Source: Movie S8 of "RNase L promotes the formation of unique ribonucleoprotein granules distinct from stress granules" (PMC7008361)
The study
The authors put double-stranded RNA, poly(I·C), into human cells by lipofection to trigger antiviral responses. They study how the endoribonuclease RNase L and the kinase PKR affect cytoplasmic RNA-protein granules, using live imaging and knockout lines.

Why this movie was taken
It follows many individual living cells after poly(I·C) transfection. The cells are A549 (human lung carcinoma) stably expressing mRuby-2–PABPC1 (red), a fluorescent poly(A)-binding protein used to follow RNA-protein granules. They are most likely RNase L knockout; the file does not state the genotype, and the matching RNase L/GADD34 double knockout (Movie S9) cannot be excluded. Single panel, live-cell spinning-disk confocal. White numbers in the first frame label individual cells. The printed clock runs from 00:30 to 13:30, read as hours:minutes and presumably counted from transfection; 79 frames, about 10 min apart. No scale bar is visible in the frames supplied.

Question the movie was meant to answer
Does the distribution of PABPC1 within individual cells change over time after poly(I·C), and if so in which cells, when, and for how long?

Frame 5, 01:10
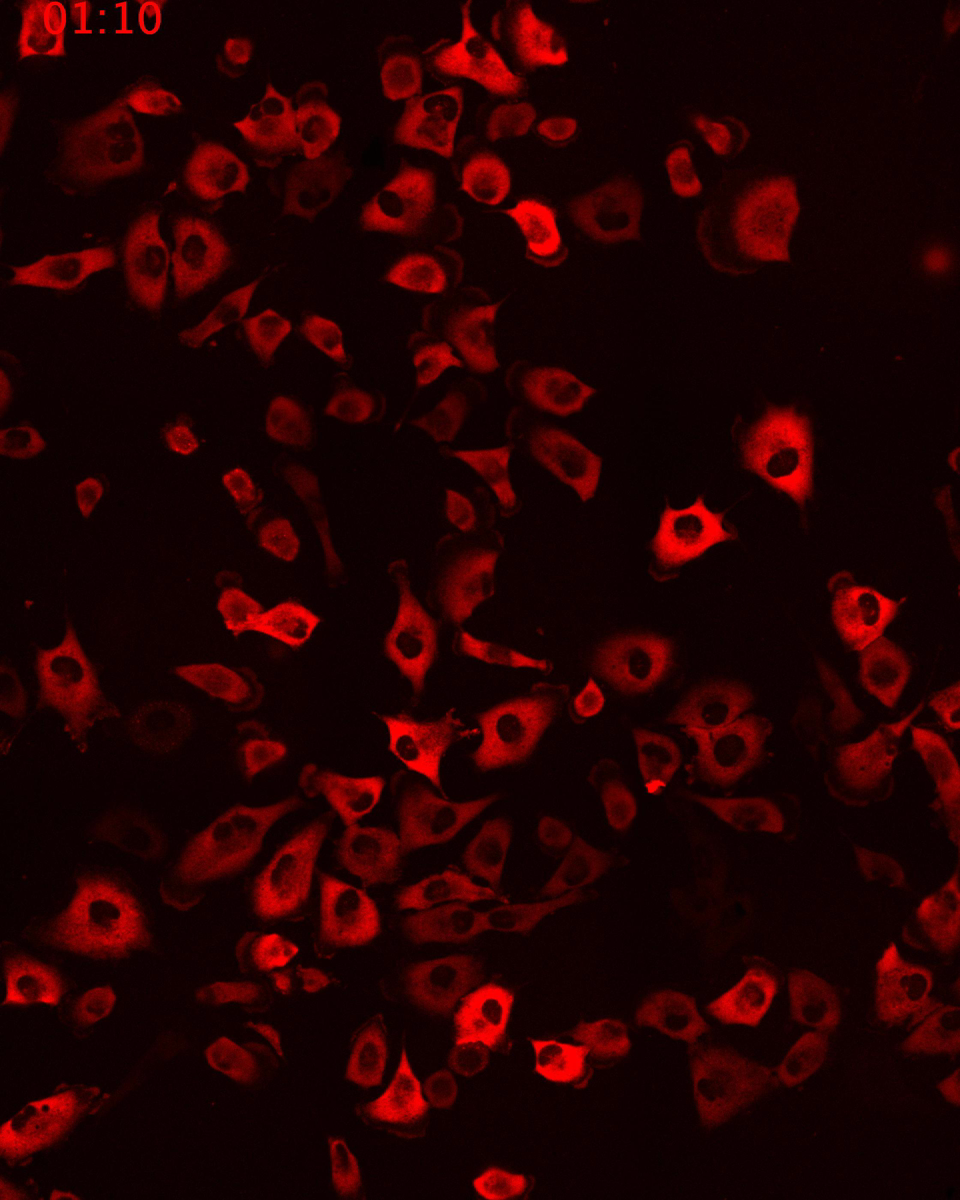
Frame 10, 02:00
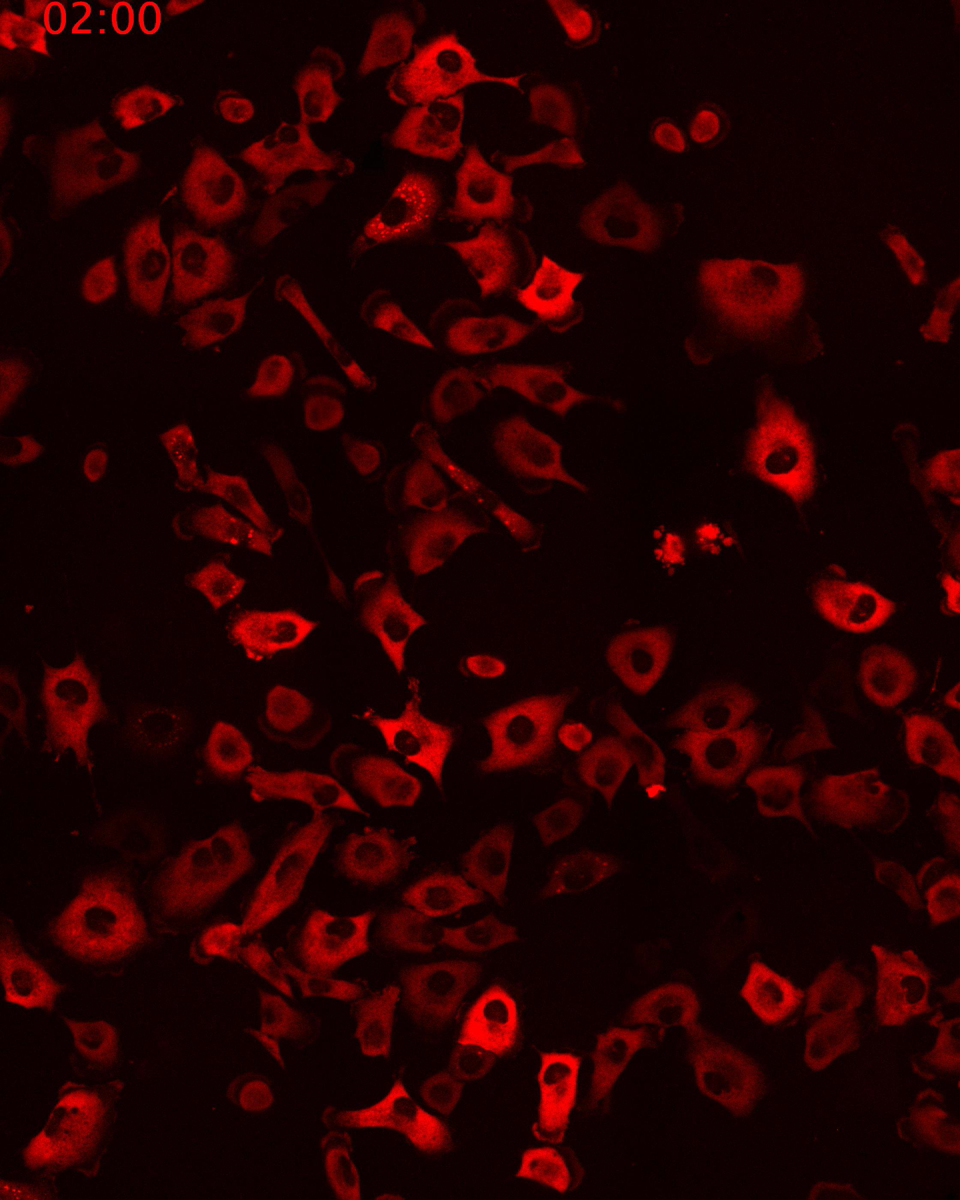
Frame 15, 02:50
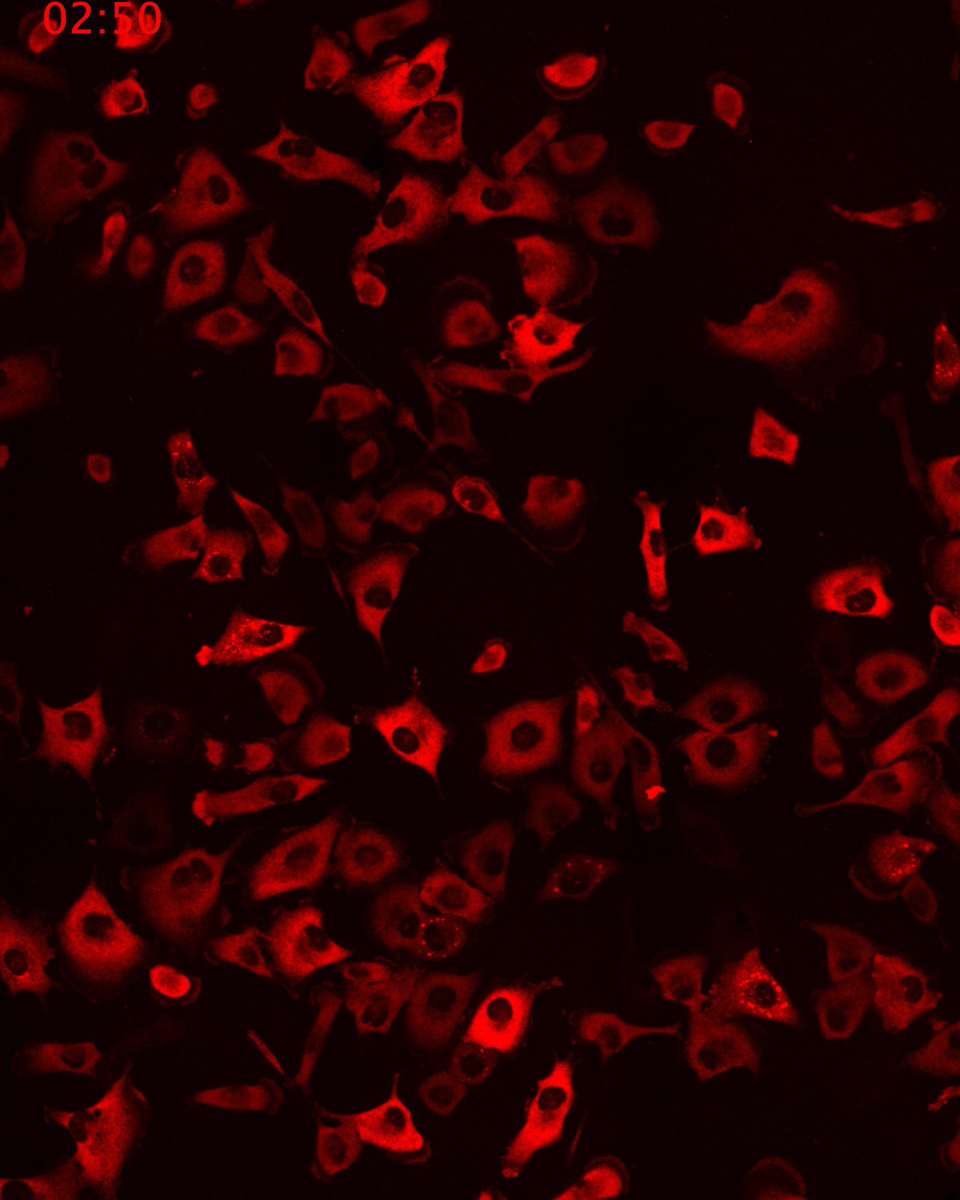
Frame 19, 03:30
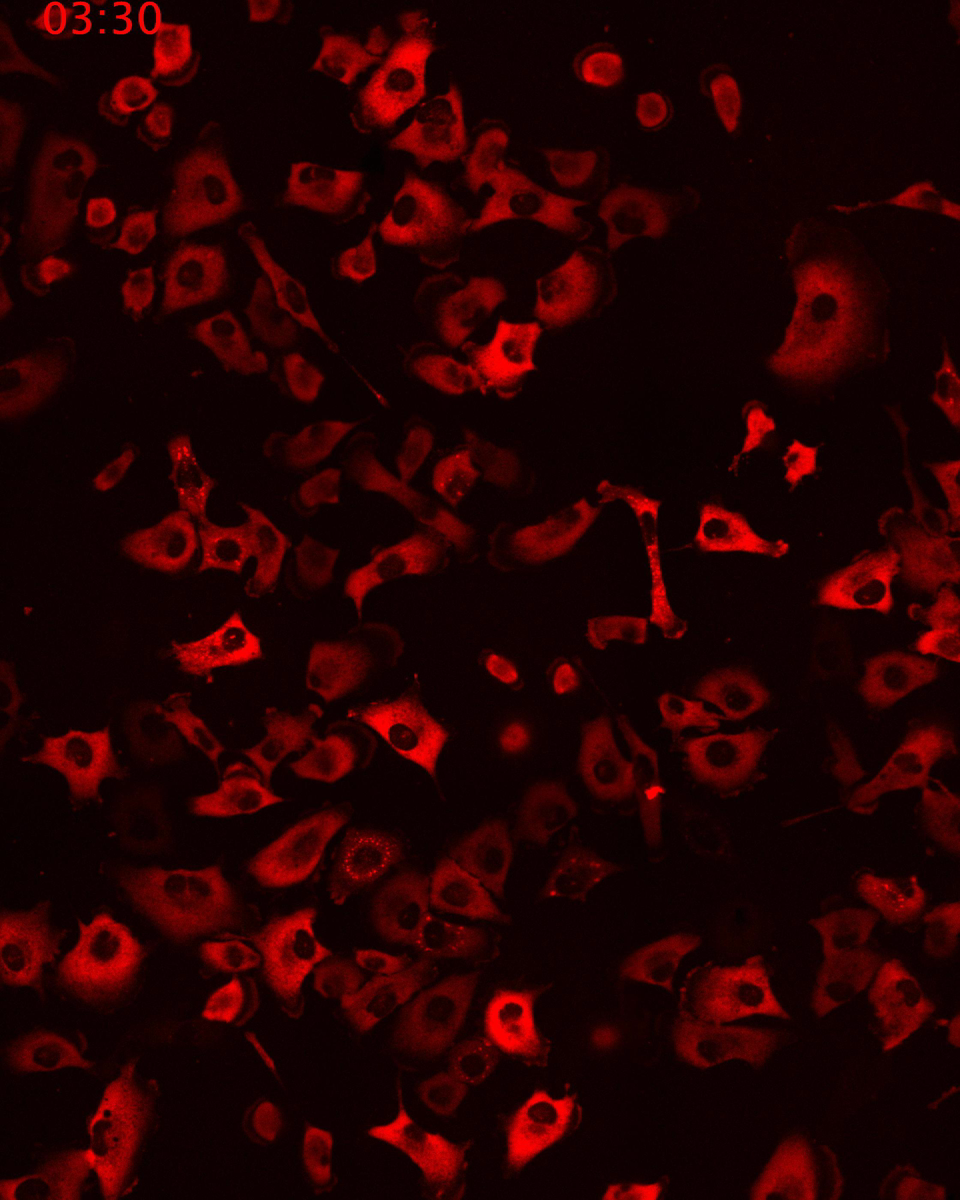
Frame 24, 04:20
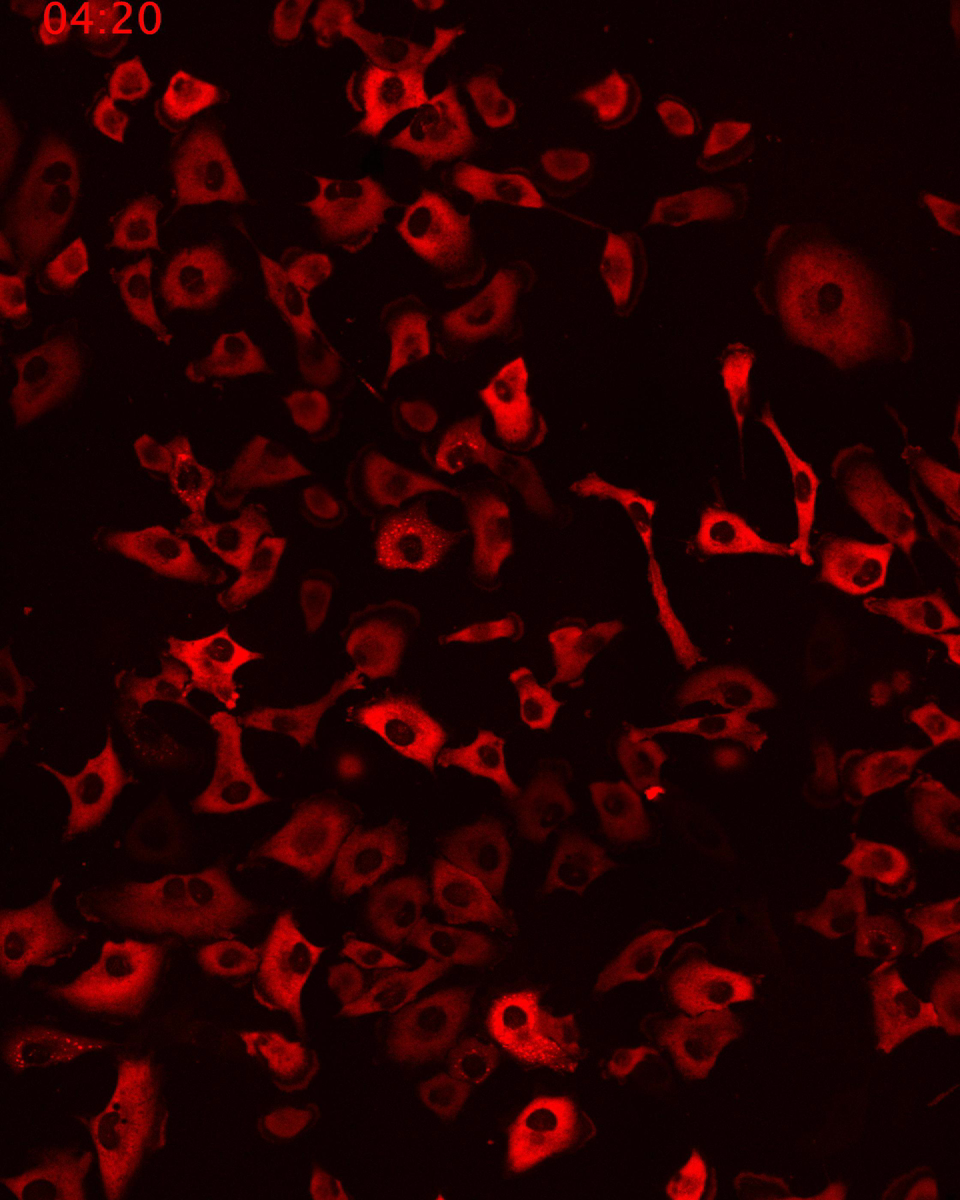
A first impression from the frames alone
Granule onset may be enriched in the first 20-100 minutes after mitosis. Seen: several pairs become granular soon after birth. Daughters above cell 93 are punctate by 01:10, the right-hand pair (born about 04:30) at 05:40-05:50, the upper pair (about 07:20) at 08:50-09:00, and the lower-central pair (by 11:50) at 12:10-12:20. Earlier notes read this as shared inheritance of dsRNA, but a shared trigger in division itself would also explain it. Known: PKR has been reported to be activated in mitosis by cellular dsRNA, and nuclear-envelope breakdown mixes compartments. Inference: mitosis could expose PKR to poly(I·C) or endogenous dsRNA. Against it, many dividing cells respread smooth, and one daughter of cell 6 responds only about 4.5 h later while its sister stays smooth at that time.

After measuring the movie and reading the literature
Newborn cells may form stress granules more often
After virus-like RNA was put into human lung cancer cells, at least one daughter formed granules within 100 minutes in 8 of 35 divisions, often both sisters together, but this one movie does not show that division itself raises the chance.

The test this claim most needs, granule onset against time since division in fully tracked cells, was not done, and the replication movie was opened but not scored. What follows is a census of one movie by one unblinded reader.

When double-stranded RNA enters these lung carcinoma cells, some gather PABPC1 into granules, at very different times. The first reader asked whether division sets the moment. The named events are genuine: four mothers round up, split, and both daughters show internal puncta 20-100 min later, with no sign of drift or repeated frames as the cause.

I listed divisions from rounding and splitting alone. Thirty-five could be followed for about 100 min. In 8 of 35 at least one daughter became granular, in five of them both; in 27 both spread smooth. Four positives were new. Two of these had a clearly smooth sister. Cell 93, beside the first pair, became granular at the same time with no division in view, as did many cells elsewhere.

The paper's 44% of cells implies about 7% per cell per 100 min. Daughters reached 19%, a ratio of 2.6, but the bootstrap range, 0.997-4.4, includes no effect. P is 0.003 if a pair counts once and 0.10 if sisters are independent. Without the four pairs that prompted the idea, 4 of 31 remain, about what is expected, though that removal is biased downwards. An automated spot test gave 7 events against 2.9 at one threshold and non-significant excesses at two others; it missed half of my positives and flagged three smooth divisions. The window was chosen on these same data.

Sister agreement, 5 of 8, is the firmer pattern. Inheriting one cytoplasm and one RNA dose explains it without a mitotic trigger, but dose was not seen. A response delayed until respreading, mitotic activation of PKR (Kim et al. 2014, known to me only by title) and better endosomal release are untested. A few cells became granular after rounding with no division I could see, so rounding is a rival.

Figure 4 of the source, the one that plots this movie, shows duration, disassembly and reassembly, and nothing by division; the text passages found add nothing on it. My searches found no paper measuring onset against time since division, but the nearest could not be opened. Blind scoring of Movie S9, with tracked non-dividing cells, would be the cheapest decisive step.

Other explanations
These overlap and do not sum to 100%.
1) No enrichment: chance plus picking striking pairs. For: interval includes 1; P = 0.10 with independent sisters; held-out 4 of 31; window chosen on the same data. Against: P = 0.003 if a pair is one unit; four positives beyond the reader's list. About 55-60%.
2) Mitosis exposes PKR to dsRNA. For: PKR activation by cellular dsRNA in mitosis is reported by title (Kim et al. 2014, not opened). Against: 27 of 35 divisions stay smooth; no mock or PKR-null divisions. About 12%.
3) Division helps poly(I:C) leave endosomes. For: the delay fits. Against: no labelled poly(I:C); no test found in one search. About 12%.
4) Backlog: response held while rounded, then released. For: onset 20-40 min after birth in two pairs. Against: a rounded phase of about 40-50 min could add less than 2-fold, and delays reach 100 min. About 20%.
5) Rounding and respreading without division. For: a cell at (524,330) is small and respread at f50 and granular at f51; a long-rounded cell resettles at f72 and is granular at f77. Against: the first may come from a half-hidden mitosis at f38. About 15%.
6) Detection bias: compact cells show puncta more readily. Against: many of the 27 negative pairs look equally compact. About 15%.
7) Edge blebs: excluded for the counted cells by internal puncta around a dark nucleus.

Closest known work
Nearest paper opened: PMC7008361, the source. Same movie, asynchronous stress granules after poly(I:C). Left over: onset sorted by recent division (8 of 35) and sister agreement (5 of 8).
Nearest idea, not opened: PMC4066401, Kim et al. 2014, 'PKR is activated by cellular dsRNAs during mitosis' (not in the open collection; title from the references of PMC11978871). By title it links PKR to mitosis through endogenous dsRNA; whether it covers granules or daughters is unknown to me.
PMC11978871 (reference-list passage only): PACT restrains PKR on endogenous dsRNA.
PMC3509664 (reference-list passage only): PKR and HCV review citing Ruggieri et al. 2012 on SG oscillation, which I did not open.
PMC8626422 (abstract only): SERBP1 in mitosis, translation repression and RNP granules; different trigger.
PMC8097338 (abstract only): DYRK3 and SG dissolution; not dsRNA stress.

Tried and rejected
The first blur detector failed its positive control (4 of 37). The trained rounding classifier was partial: in cross-validation it missed some known mitoses, including m26, so the census may be incomplete. Candidates noticed through their granules (885,745 at f47; 525,330 at f60; the f51 cell) were kept out of the counts. Automated spot linking was contaminated by neighbours and edges, and the space-time test missed 4 of my 8 positives. Replication in the last movie was started and not scored. No frame-resolved hazard was made; the baseline is the paper's 44%, averaged over 13 h and including post-mitotic cells. It may come from different scoring of granules than mine.

